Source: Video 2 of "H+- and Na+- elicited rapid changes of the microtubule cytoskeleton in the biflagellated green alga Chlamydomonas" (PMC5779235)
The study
The authors express EB1, a protein that binds growing microtubule plus ends, fused to the bright fluorescent protein NeonGreen at endogenous level in the green alga Chlamydomonas reinhardtii. They film live cells to ask how the microtubules respond to changes in their surroundings, such as acid and salt.

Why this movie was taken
It is part of the basic description of the reporter in wild-type interphase cells, with no acid or added salt. The exact medium (culture medium or HEPES buffer) is not stated for this clip. Single panel, widefield fluorescence, apparently shown in inverted grey (darker = more EB1-NeonGreen); chloroplast autofluorescence may add background. Cortical microtubules start near the basal bodies at the flagellar end of the cell and run under the surface towards the opposite end; no structure is labelled in the frames. Recording at 1 frame per second under continuous excitation light; the printed clock (min:s) runs from 00:00 to 03:19. Scale bar probably 5 µm, as in the matching figure.

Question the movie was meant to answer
How is the EB1 signal distributed in unperturbed cells, and does its pattern stay the same or change during a long recording?

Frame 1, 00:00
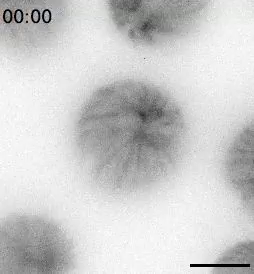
The interphase Chlamydomonas cell keeps its microtubules as a cortical cage: they start near the basal bodies at the flagellar end and run under the plasma membrane toward the opposite end. In other systems, EB1 recognises the nucleotide-dependent lattice at a growing plus end and falls off as the tubulin matures, so EB1-NeonGreen normally marks growing tips as short comets, over a diffuse pool of unbound protein. This recording asks whether that pattern holds for more than three minutes without acid or added salt, although continuous excitation light could itself act on the cell.

At the start, the central cell concentrates EB1 in an off-centre focus, probably the basal body region viewed partly end-on, with a second, weaker patch beside it. Faint streaks fan out from this area toward the cell edges, as expected of EB1 on cortical microtubules. Some look longer than a typical comet; they could be several tips in line, neighbouring microtubules, or EB1 along the lattice, and one still frame cannot separate these or show growth. The haze throughout the cell is probably soluble EB1 plus out-of-focus signal and chloroplast autofluorescence. The neighbouring cells lie at other orientations or depths, so their arrays are harder to read.

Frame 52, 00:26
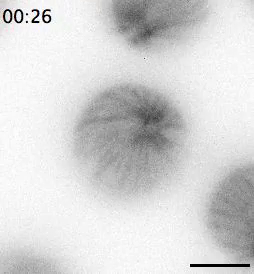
The central cell keeps its microtubule array polarised around one organising site, but its EB1 is not travelling outward as comets. EB1 stays concentrated at the same off-centre focus, and the streaks radiating toward the cortex hold their positions: over any 15 s the streak pattern largely matches itself, with no clear signal moving away from the focus. A tip growing at 0.1–0.2 µm/s would cover 2–5 µm in 26 s, so long tracks with few or no advancing tips are the simpler reading.

One streak, about 4–5 µm long, links the central focus to the cell margin throughout. Its steadiness suggests EB1 spread along a microtubule or bundle rather than a train of growing tips. The finer streaks also persist, though faintly. Growth could be paused or slow, or tips could lie out of view toward the far end of the cell, but newly launched tips should then still cross the visible half.

The neighbour above also holds a focus at its edge, and at times a curved streak runs from it beneath the surface, supporting the focus as the basal body region. Other neighbours change position or depth; whether they drift or move actively is unclear.

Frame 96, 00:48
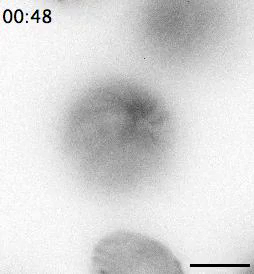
The central cell keeps its polarised array, and what changes is probably how the cell sits in the focal plane rather than its microtubules. Its streaks stay distinct to 00:33, blur at 00:37, are sharp again at 00:40, then fade until few remain at 00:48, while the EB1 focus persists. Microtubules growing at typical rates, around 0.1–0.2 µm/s, could not rebuild a 4–5 µm track in 3 s, so a slight tilt or rise of the cell explains the return better than disassembly and regrowth. The long streak and second patch weaken along with the finer streaks, which fits. At 00:48 the newly arrived cell below has a crisp edge while the central cell is blurred, so the cell itself has probably moved.

The neighbour above holds its marginal EB1 focus until 00:44; by 00:48 only a blurred cell lies farther over, either the same cell displaced or another. Flagella could drive such movements, but none are visible, and passive drift remains possible.

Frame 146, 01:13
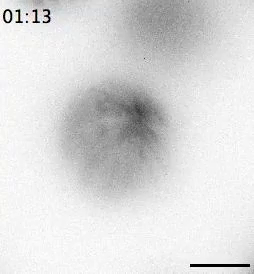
The central cell keeps its EB1 focus and radial array for most of this interval, then probably begins to grow microtubules visibly. The streaks missing at 00:48 are back by 00:52, fanning across the half of the cell farthest from the focus. At the growth rates used earlier, tips would advance under 1 µm in those 4 s, so the array was probably there all along and came back into focus. The streaks blur again by 01:00, return only faintly around 01:09–01:10, and are mostly lost at 01:13. Until about 01:08 no EB1 signal clearly moves outward, though the blur limits this.

From about 01:08 a faint EB1 signal on the far flank moves away from the focus, by roughly 0.6 µm in 5 s (about 0.12 µm/s, assuming a 5 µm bar), while the focus keeps its distance from the cell centre. That is probably the first travelling tip. EB1 at the focus also strengthens slightly: two patches joined by a short link at 00:56 become one denser, elongated mass by 01:13, with an arc around a paler zone, probably an organelle that excludes EB1, such as the nucleus or a contractile vacuole. A small tilt could merge the patches, but local EB1 gain fits as well.

The cell below advances to 00:56, withdraws, reappears at 01:06–01:09 and is gone by 01:13, so these cells are not firmly held.

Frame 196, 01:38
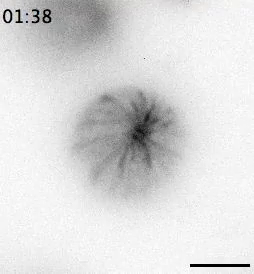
The central cell switches its EB1 from fine, nearly fixed streaks to thick, short comets that travel outward, so many microtubules now grow at once. From about 01:12 to 01:22, EB1 signals begin to move away from the focus in several directions. By 01:25 they form a fan of thick stretches, and those on the far half advance at about 0.13–0.17 µm/s (assuming a 5 µm bar). A dense EB1 spot beside the focus appears around 01:22 and lengthens into an outgoing streak by 01:36. EB1 at the focus and in the streaks becomes clearly stronger while the cell's overall signal changes little, which fits soluble or lattice-bound EB1 moving onto growing tips.

The cell also rolls: the focus moves from near the edge at 01:13 to a more interior position by 01:38, turning the flagellar pole toward the objective and sharpening the view. Rolling alone would not send signals outward in several directions at a steady growth rate. What triggers the switch is not shown; it happens under continuous light, but the movie contains no test of light.

The focus resolves into several spots of changing shape, some of them young tips. A separate patch at the cortex strengthens from 01:29 onward; whether it is clustered tips or another EB1 pool is unclear. The array stays polarised through the change.

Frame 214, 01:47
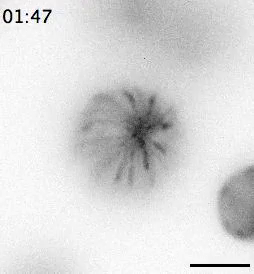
The central cell keeps growing its microtubules: EB1 signals move outward along several spokes while the focus stays nearly still. Rolling would shift the spokes together in one direction, so growth explains this better. A short streak emerges beside the focus by 01:41 and by 01:47 is a detached comet about 1 µm long. On a neighbouring spoke, the leading end advances roughly 1.2 µm in 9 s, then fades toward the cell edge while a stronger EB1 stretch trails behind. That is about 0.13 µm/s, assuming a 5 µm bar; another spoke advances nearer 0.19 µm/s. The trailing stretch suggests successive tips following one track.

The spokes on the far side fade, and the cortical patch softens, perhaps through slight tilting. A neighbouring cell comes sharply into focus by 01:44, with EB1-rich spots at its margin; its movement is probably whole-cell motion.

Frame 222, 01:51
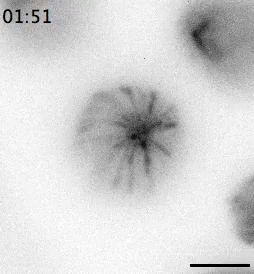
The central cell keeps sending growing microtubules outward from the basal body region in several directions at once. On the spoke where EB1 was brightest near the cell edge, the leading end advances roughly 0.8 µm in 4 s. The comet that had detached beside the focus moves out about 0.5 µm, giving about 0.1–0.2 µm/s. A small focus change could also widen the array, but new short streaks appear close to the focus while older ones on the same side move outward and fade. That favours successive tips leaving the same region. At the nearby margin, one streak bends along the cell edge, as expected if the microtubule follows the cortex.

The focus now resolves into two dense spots about 1 µm apart, perhaps separate microtubule origins; nothing here identifies them.

The neighbour coming into focus shows a V-shaped EB1 focus at its edge, with two arms running beneath the surface. This side view again supports a basal body origin feeding a cortical cage. Whole-cell motion explains its rapid appearance.

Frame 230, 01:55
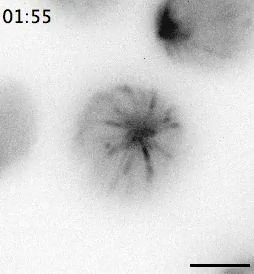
The central cell keeps renewing its cortical array from the basal body region while the cell stays nearly still. On the side away from the bend at the margin, one spoke's leading end advances about 0.7 µm in 4 s, and a spoke on another side lengthens by a similar amount, both near 0.18 µm/s. A denser EB1 stretch follows behind the first tip, again suggesting successive tips on one track or bundle.

One of the two dense spots I suggested might be separate microtubule origins was more likely a young growing tip, because it slides outward into that spoke and elongates. Near the closest edge, a formerly continuous streak resolves into two spots on slightly diverging paths, probably tips on neighbouring microtubules. Other, older streaks fade.

The upper neighbour's V-shaped focus changes shape within single seconds and ends as a dense wedge. That is too fast for microtubule growth, so the cell is probably rotating its EB1-rich pole through focus rather than recruiting more EB1.

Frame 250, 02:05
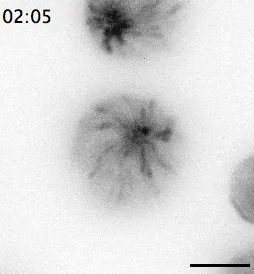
The central cell keeps launching growing tips from its basal body region, and EB1 hands over from one tip to the next along the same track. On the strongest spoke, the dense stretch that trailed the first tip travels outward about 1.8 µm in 10 s (about 0.18 µm/s), while the earlier outer end fades. This supports successive tips following one microtubule or bundle. On the side of the nearest edge, an EB1 mass separates from the focus by 02:00, moves toward the margin and looks forked by 02:05, probably as neighbouring tips diverge. A fresh short streak also appears beside an older spoke by 02:03. The cell body shifts slightly relative to the focus, so a small roll probably inflates the faster apparent outward movement on the opposite side.

The upper neighbour slides about 4 µm, and its wedge opens into a many-armed focus with streaks along the cell body. It is probably turning its EB1-rich pole toward the objective, exposing the same polarised array.

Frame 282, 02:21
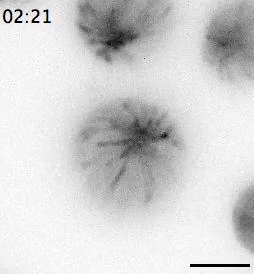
The central cell keeps replacing its growing microtubules, and its EB1 pattern turns over almost completely while the array stays polarised. On the spoke that was strongest at 02:05, the outer EB1 end travels about 2 µm farther by 02:18 (roughly 0.15 µm/s) and weakens. It then stops advancing visibly, so the tip has probably stalled, lost EB1 or followed the curved cortex out of focus.

On a neighbouring spoke, a short streak leaves the focus by 02:13 and moves out at about 0.2 µm/s. By 02:21 it is a detached comet about 2 µm long with a new streak emerging behind it. The gap shows that EB1 here marks a moving tip region rather than coating the whole track, favouring successive tips on this spoke.

Near the closest edge, the forked EB1 mass breaks into small spots and short streaks, probably diverging tips. The upper neighbour's focus shifts toward its edge and becomes a wedge again as the cell turns.

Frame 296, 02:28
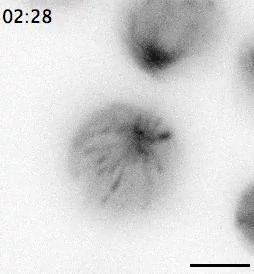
The central cell keeps elongating microtubules from its basal body region, and its EB1 is now mostly in short, separate tips. The comet that had detached by 02:21 moves outward about 1.3 µm in 7 s, or roughly 0.15–0.2 µm/s after allowing for a slight shift of the cell. On the adjacent flank, the long spoke loses continuity from 02:23, and several short streaks fan across that area. This favours staggered tips on neighbouring tracks, although a small tilt could also break up the spoke. A fresh streak extends from the opposite side of the focus by 02:27.

The dense EB1 spot near the closest edge stays almost in place and only elongates. A tip growing across the field would have moved about 1 µm, so this is probably a more stable pool, crowded tips, or growth along the steeply curved cortex. Earlier outward signals on this side also stopped near the same distance from the focus, close to the cell outline, which favours tips arriving where the cortex turns away.

The upper neighbour jumps about 2 µm between 02:27 and 02:28, and its streaks give way to a compact wedge: whole-cell motion, not microtubule loss. The other neighbour briefly shows a two-part focus with streaks around 02:23, then moves away.

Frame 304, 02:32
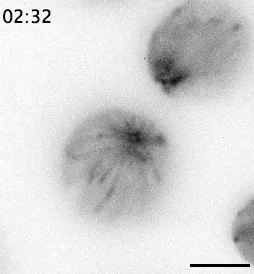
The central cell keeps extending cortical microtubules while it drifts as a whole by about 0.6 µm. Relative to the EB1 focus, the outer end of the detached comet advances only about 0.5 µm in 4 s (roughly 0.12 µm/s), and short streaks on the adjacent flank move out similarly. The comet's dense part thins into a longer, more even streak, perhaps as EB1 spreads along the track or another tip follows. A thicker streak emerges from the focus toward the opposite flank by 02:32, probably new growth.

The dense spot near the closest edge travels with the cell but gains no distance from the focus, and it weakens. This fits a cortex-attached pool or crowded tips better than a tip growing across the field.

The upper neighbour drifts about 2.4 µm and sharpens, resolving its wedge into two EB1-rich masses behind a small pointed projection, probably the papilla where flagella emerge. That strengthens the basal body reading. Spots along its distant cortex may be tips that have reached far from this pole.

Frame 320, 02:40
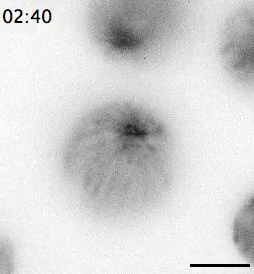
The central cell keeps growing its cortical microtubules until about 02:38, after which its cage slips out of focus. On the flank facing away from the upper neighbour, the short streaks move roughly 1 µm farther from the EB1 focus in 6 s (nearly 0.2 µm/s), while the former comet thins and fades toward the cell margin. The whole cell shifts about 1 µm between 02:34 and 02:36, so a small roll may inflate that rate. The thick streak I called probable new growth breaks into finer ones by 02:34, so it was more likely overlapping tips. The dense spot near the closest edge still gains no distance, as expected of a cortical pool or of tips turning down the curved surface.

By 02:40 the cell has shifted back and most spokes are blurred together while the focus remains: defocus fits better than disassembly within 2 s.

The upper neighbour keeps its two-armed EB1 mass behind the probable papilla until 02:38, then blurs and travels about 2–3 µm in each of the next two seconds. Its EB1-rich pole can be followed to the blurred cell above at 02:40, so that is probably the same cell swimming or drifting away.

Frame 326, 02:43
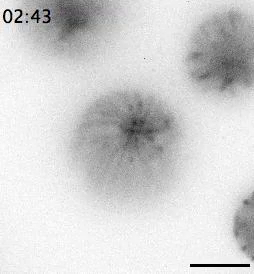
The central cell has probably rolled again, turning its flagellar pole toward the objective, so the microtubule array now shows its origin instead of its far side. The cell body shifts about 1 µm but the EB1 focus only about 0.4 µm, leaving the focus farther from the nearest edge. The dense mass resolves into several spots with short streaks on most sides, while the long far-side spokes dim. Such a broad change in 3 s fits a changed view better than microtubule loss.

Some growth may continue beneath this: on the flank away from the upper neighbour, one EB1 streak's outer end gains roughly 0.4 µm from the focus, a typical rate but one that rolling could mimic. The spot near the closest edge again gains little distance, as expected of a cortical pool.

The upper neighbour moves off and blurs, while another approaches with EB1 streaks near its margin. They travel in different directions from the central cell, so stage drift alone cannot explain these movements. A nearly stationary cell shows discrete EB1 spots along its rim, probably cortical tips seen near end-on.

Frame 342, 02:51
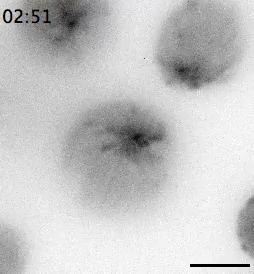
The central cell keeps growing microtubules from its basal body region, and its far-side spokes reappear, supporting a change of view rather than loss at 02:43. Faint streaks toward the far flank are clearer by 02:48, then blur at 02:51, leaving one short streak prominent. The several EB1 spots at the focus now merge into one dense mass with an arm toward the closest edge, probably because the cell tilted slightly. Within that arm, a compact EB1 spot moves about 0.4 µm farther from the focus between 02:44 and 02:49, near 0.1 µm/s, so it is plausibly a growing tip heading toward the more stable cortical patch.

The approaching neighbour carries short EB1 streaks near its rim that condense into spots by 02:48, perhaps tips turning down the curved cortex and seen end-on. Between 02:49 and 02:51 it shifts about 1–2 µm and its rim pattern becomes a polar wedge, too fast for regrowth: the cell has probably rotated.

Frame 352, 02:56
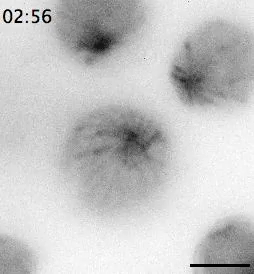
The central cell keeps the same polarised array and goes on growing along the far flank, although some EB1 there appears by coming into focus. The short streak left at 02:51 gains a second segment farther out by 02:52, over 1 µm in a second and much too fast for a growing tip, so that segment was probably already there. Once visible, both segments advance: the inner, denser stretch gains about 0.6–0.7 µm from the focus by 02:56, near 0.13 µm/s, and the outer one moves out at a similar rate. EB1 signals on a neighbouring track do the same. As the segments join into a thin line reaching toward the far flank, several tips probably occupy one track or bundle.

The arm toward the closest edge resolves into a bent path running outward to the cortical patch, which does not extend.

The upper neighbours confirm whole-cell movement. One moves about 3 µm and sharpens, showing a dense EB1 mass behind a small papilla-like projection. The other turns its EB1-rich pole sideways between 02:54 and 02:56, exposing arms radiating beneath the surface. Nearly three minutes of light has not visibly dispersed EB1 from these poles.

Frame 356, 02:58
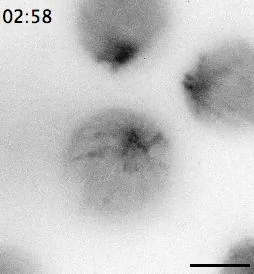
The central cell keeps extending tips along the long track toward the far flank. The outer end of that thin line and the denser EB1 stretch behind it each gain about 0.3 µm from the focus, about 0.15 µm/s. Two seconds alone could reflect a slight roll or sharper focus, but the gain continues the advance seen on this track since 02:52, so growth is the better explanation. The bent path and cortical patch gain no distance from the focus, as expected of a stable pool or of tips where the cortex curves away. Short prongs of EB1 below the focus become distinct within a second, so they were probably already there.

Both upper neighbours move as whole cells, by about 2 µm and 1 µm. The first blurs, then sharpens to show its EB1 mass behind the papilla-like projection again; the second turns nearly side-on, with EB1 at a pointed pole and arms running back along both edges, further support for a flagellar-pole origin.

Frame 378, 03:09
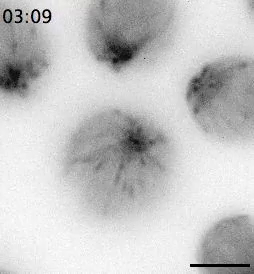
The central cell keeps growing microtubules, launching staggered tips from a basal body region that stays almost still. The EB1 prongs below the focus move about 1.5–2 µm outward in 11 s, or 0.15–0.2 µm/s, and a gap opens behind them. So although they were probably present before 02:58, they were growing tips rather than fixed structures. Behind and beside them, a fresh streak leaves the focus by 03:05, lengthens by 03:07 and looks largely detached by 03:09, while another extends toward the adjacent margin. Because these streaks start at different times while the focus hardly moves, growth explains them better than rolling.

The long far-flank track breaks into EB1 spots around 03:05 and then looks more continuous, as expected if several tips share a bundle. The cortical patch near the closest edge keeps its distance from the focus but fades.

One neighbour first displays arms running back from its EB1-rich pole, then turns to spread many spots across its surface; another arrives abruptly by 03:05. Both are whole-cell movements. After 189 s of light, tip growth persists.

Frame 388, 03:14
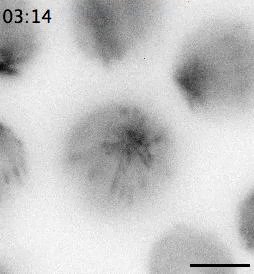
The central cell goes on launching microtubules from its basal body region, and EB1 again marks successive waves of tips. Below the focus, the leading comets move outward roughly 0.6–0.9 µm by 03:12 (about 0.2–0.3 µm/s, perhaps inflated by a slight roll), and by 03:13 several run side by side, as expected of tips on neighbouring cortical tracks. Meanwhile a dense arm lengthens from the focus toward the adjacent margin, then gains little after 03:12. The far-flank track splits into a lingering outer stretch and a stronger stub beside the focus, probably a younger tip on the same bundle. The cortical patch keeps its distance.

At 03:14 the fine comets blur within a second while the focus persists, which fits defocus rather than disassembly. The cell above blurs too, but the cells on the left stay sharp, so a stage-wide focus change alone does not explain it. On the right, a neighbour gathers its scattered EB1 spots into a polar wedge between 03:12 and 03:14, probably by rotating.

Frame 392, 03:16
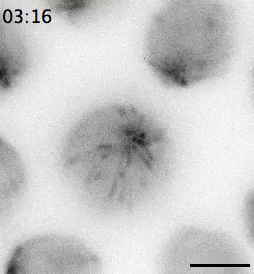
The central cell still has its growing microtubules: the fine comets blurred at 03:14 are back by 03:15 and sharp at 03:16, close to where they were. Regrowth could not restore streaks several micrometres long in 1–2 s, so this supports defocus. Growth probably continued meanwhile. The EB1 stub on the far-flank track, joined to the focus at 03:14, is separated from it by a gap at 03:16, as expected of a young tip leaving its origin. Below the focus, the longest comet's outer end lies roughly 0.5 µm farther out, but sharper focus and a slight shift of the focus make any rate unreliable. The arm toward the adjacent margin now resolves into two parallel strands, probably neighbouring microtubules, and barely lengthens.

The upper-right neighbour moves about 3 µm and swings its EB1-rich pole from sideways to downward, while another cell comes into focus below with EB1 at its margin. Such separate movements within 2 s are whole-cell motion, not microtubule remodelling.

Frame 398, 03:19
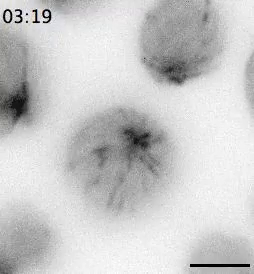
The central cell ends the recording still growing microtubules. Below the basal body region, the longest comet's outer end moves about 0.6–0.7 µm farther from the EB1 focus in 3 s, and its parallel neighbour advances too. The two-stranded arm toward the adjacent margin gains a similar distance, so its earlier lack of lengthening was a pause or a focus effect, not an end to growth. About 0.2 µm/s is near the upper part of the range seen since comets appeared. The stub on the far-flank track moves slightly outward and forks more clearly, probably as two tips diverge, while EB1 farther out fades.

The left neighbour swings its EB1-rich pole about 3 µm into view. A streak 3–4 µm long appears along its edge within the last second, too fast for growth, so rotation or refocusing probably exposed an existing cortical track or bundle.

After 199 s of light, the polarised array and its EB1-rich origin persist, but this is not the state in which the cell began. The opening streaks were fine and nearly fixed; the cell now carries discrete tips that turn over within seconds. Tip growth, once visible, has lasted about two minutes.

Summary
The interphase cell keeps one polarised cortical microtubule array, organised from an EB1-rich site that is probably the basal body region, but changes how EB1 is spread over it. Side-on neighbours support the origin: EB1 concentrates at one pole, behind a probable papilla at 02:32, with arms running beneath the surface. From 00:00 to about 00:35 the central cell shows fine, faint streaks that hold their places, with no clear outward movement; blur from 00:37 to 01:10 hides much of what follows. Between about 01:08 and 01:25 thick, short EB1 comets appear and begin moving outward in many directions, as the cell also rolls its flagellar pole toward the objective. They travel at roughly 0.1–0.2 µm/s (assuming a 5 µm bar), detach from the focus and are followed by new ones until 03:19, apart from seconds lost to tilting and defocus. Once comets appear, EB1 turns over as tips advance and fade, while the origin and radial layout persist.

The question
EB1 is distributed as a polar focus, cortical streaks or comets, and a diffuse signal. The layout is stable but the pattern is not: EB1 goes from fine, nearly fixed streaks, probably spread along microtubules, to strong moving comets. Rolling and focus affect the view but do not explain the switch. When the focus again lies about 2 µm off-centre, near 02:24–02:28, streak contrast is still about 1.6 times that of the first 35 s and the focus is stronger, while the cell's mean signal is about the same. Over 15 s the early pattern largely matches itself; the later one does not. This fits EB1 redistributing onto growing tips as growth starts or speeds up. The comets later weaken somewhat but do not return to the starting pattern. Another recording of wild-type cells in this study shows moving comets throughout, so comets are a normal state. One cell, without a low-light control, cannot show what causes the switch.

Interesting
1. The switch occurs without added acid or salt and under constant light. In compressed cells from the same study, light instead makes comets fade, leaving EB1 along whole lines, and comets return after darkness. The opening pattern here resembles that lit state, so the cell may have been recovering from mounting, earlier light or another disturbance; this is a guess. Confidence that the pattern changed is high, in the cause low. Immobilised cells filmed with sparse and continuous exposure, with and without a dark rest, would test it.

2. Successive EB1 tips seem to follow one path (about 01:38–02:21, 02:52–03:16), suggesting bundles that guide regrowth, or repeated regrowth of one microtubule. Confidence is moderate. Imaging EB1 with labelled tubulin at high resolution would separate these.

3. An EB1 patch near the closest edge gains little distance from the focus at 02:28–03:14. Several earlier tips on this side also stopped near the cell outline, so tips turning down the curved cortex are the simplest reading; a cortical capture site remains possible. Confidence is low to moderate. Volumetric imaging and photobleaching would test for a stable pool and its exchange.

